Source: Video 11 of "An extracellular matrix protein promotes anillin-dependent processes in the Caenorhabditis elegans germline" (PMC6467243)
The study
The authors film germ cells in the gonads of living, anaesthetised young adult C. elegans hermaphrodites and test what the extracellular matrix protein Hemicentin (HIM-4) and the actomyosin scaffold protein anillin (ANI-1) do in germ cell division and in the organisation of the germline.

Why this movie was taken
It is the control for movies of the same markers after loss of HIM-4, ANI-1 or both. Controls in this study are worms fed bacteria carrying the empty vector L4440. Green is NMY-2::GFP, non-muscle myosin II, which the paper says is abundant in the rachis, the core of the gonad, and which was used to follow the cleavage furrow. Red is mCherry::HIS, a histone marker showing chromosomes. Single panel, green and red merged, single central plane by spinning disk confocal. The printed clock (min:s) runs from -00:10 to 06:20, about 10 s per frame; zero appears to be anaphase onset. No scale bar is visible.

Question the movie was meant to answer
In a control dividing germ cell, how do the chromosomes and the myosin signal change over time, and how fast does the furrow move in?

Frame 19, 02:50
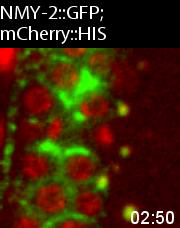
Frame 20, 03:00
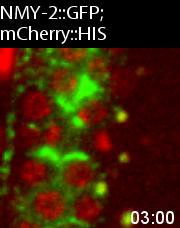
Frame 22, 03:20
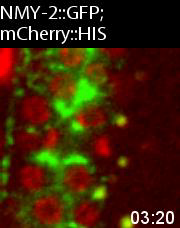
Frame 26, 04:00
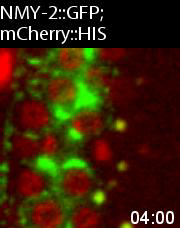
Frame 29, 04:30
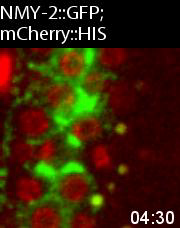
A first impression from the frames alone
The division places one daughter close to the gonad midline, and the new myosin partition lines up with the midline myosin. At metaphase the plate lies in one row of nuclei, between an upper and a lower neighbour. After division the outer daughter stays at that row's outer edge. The inner daughter sits near the midline, between the two rows. The NMY-2 column between them is roughly in line with the chain of rachis-like myosin: upper patch, strand, column, inner patch and the fainter midline strand below. Germ cells normally sit around the rachis and open into it. A division across the gonad therefore raises the question of whether the inner daughter displaces the rachis, keeps surface contact out of plane, or leaves the outer daughter reaching the rachis only through the closing ring. The notes call the inner side 'toward the rachis' but do not discuss where the daughter ends up or how it is accommodated. One plane cannot show the rachis path above or below.

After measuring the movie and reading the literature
Germ cell divides across the gonad, daughter inside
In the one cell filmed, a worm germ cell divides across the gonad tube, leaving one daughter at the edge and the other between two rows of cells, but a single optical slice cannot show whether the shared central channel is displaced.

Whether this division displaces the rachis, or leaves the outer daughter reaching it only through the ring, cannot be tested here: there is one cell, one plane, no membrane marker, and the film stops at 06:20. What follows is what can be seen in that cell.

The cell begins in the right-hand row of nuclei and splits across the gonad. Against its four neighbours, the metaphase plate is 0.96-1.05 of the way from left row to right row. The inner chromosomes are at 0.42-0.45 at 01:40 and 0.22-0.3 at the end; the outer set stays outside the row at 1.28-1.58. The daughter axis is within about 4 degrees of perpendicular to the rows. Drift does not explain this, because positions are relative to neighbours in the same frames.

The first reader's placement is partly right. By the rows, the inner daughter passes the midpoint and ends nearer the left row, though it does not take a place in it: a dim nucleus lies outside it. By the myosin below, it is in line with the inner patch and close to the lower strand, so 'near the midline' is also defensible. The column is less well described. It stands on the division plane, right of the row midpoint by every method (0.61 to about 0.9). Strand and column are separated by a dip, and the myosin steps about 25 pixels left below the column. The chain is loose.

The paper shows what the column is: Fig 5A, apparently this cell, marks two myosin foci converging and outlines both daughters afterwards. The passages read do not discuss division orientation or daughter position. Fig S4 was not opened; its caption lists only rates and times.

An ordinary reading is enough. Reviews describe a convoluted rachis in the progenitor zone and bridges closed in M phase, and off-axis spindles are known. A nucleus beside a fold can look central in one section. That the rachis is folded in this animal is inference.

The wider question is already recognised: the nearest paper opened, a 2022 review, calls bridge duplication unresolved and proposes that one daughter inherits the old bridge and the other the ring-derived one. What is left as new is a single example of a geometry that might help test this. No repeat was seen in 0 of 5 other movies, only two of which are readable for orientation and neither a control.

Verdict: a real transverse division in one cell, loosely described, with an untested interpretation and low to moderate interest.

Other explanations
1. Off-centre section (about 12%): the plane misses the rachis and the 'inner' daughter is an ordinary surface cell. For: single plane; intensity jump at frame 13; a dim nucleus beside it. Against: central NMY-2 flanked by two rows resembles a mid-section. Not excluded.
2. A real inward daughter that loses surface contact or displaces the rachis, the outer daughter reaching the rachis only through the ring (about 8%). For: inner daughter at 0.22-0.32, another nucleus on its outer side in this plane; outer daughter outside its row (1.28-1.58). Against: n = 1, 0 of 5 repeats, no contact or opening visible, film ends at 06:20.
3. The myosin as one continuous chain through ring and rachis (about 10%, not exclusive of the above). For: roughly in line above, and the column foot comes close to the inner patch. Against: dip above the column and a 25 px sideways step below.
4. Drift alone moves the daughter inward: rejected, since positions are relative to four neighbours in the same frames.

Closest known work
Nearest: PMC9669650 (opened), a review saying that how two daughters each gain a rachis bridge is unresolved. It describes ring ingression towards the rachis surface, nearly closed bridges in adult mitotic cells (Seidel 2018), ring integration into the rachis in L1 germ cells (Bauer 2021), and proposes that one daughter inherits the old bridge and the other the ring-derived one. Same: the question raised here and a candidate answer. What is left as new: one adult example with a transverse axis and an inner daughter, not described in the passages read.
PMC7559772 (opened): convoluted rachis in the progenitor zone and M-phase bridge closure. Same: an ordinary setting. Differs: no single transverse division.
PMC7467730 (opened): 97 mitoses recorded, 29 at the DTC-Sh1 interface aligned to the somatic cells more than to the gonad axis; earlier work held divisions unoriented. Same: off-axis divisions are known. Differs: not depth relative to the rachis.
PMC6224597 (opened): NMY-2 lines the rachis. PMC11706408 (opened): mitotic timing; nothing on daughter depth found. Seidel 2018 and Bauer 2021 known only through the reviews.

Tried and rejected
Automatic peak tracking was kept only to see common drift: it lost the outer daughter in frames 38-40 and put the upper-right seed on the plate in frame 1. Centroids of the ring-shaped upper nuclei differ by up to about 17 px between methods, so ranges are given. Orientation in V12-V14 was read by eye. A planned time course of green between the daughters was not computed. Ten searches did not return Seidel 2018. My first version called the jump at frames 19-20 a possible focus change; it is mostly field drift.

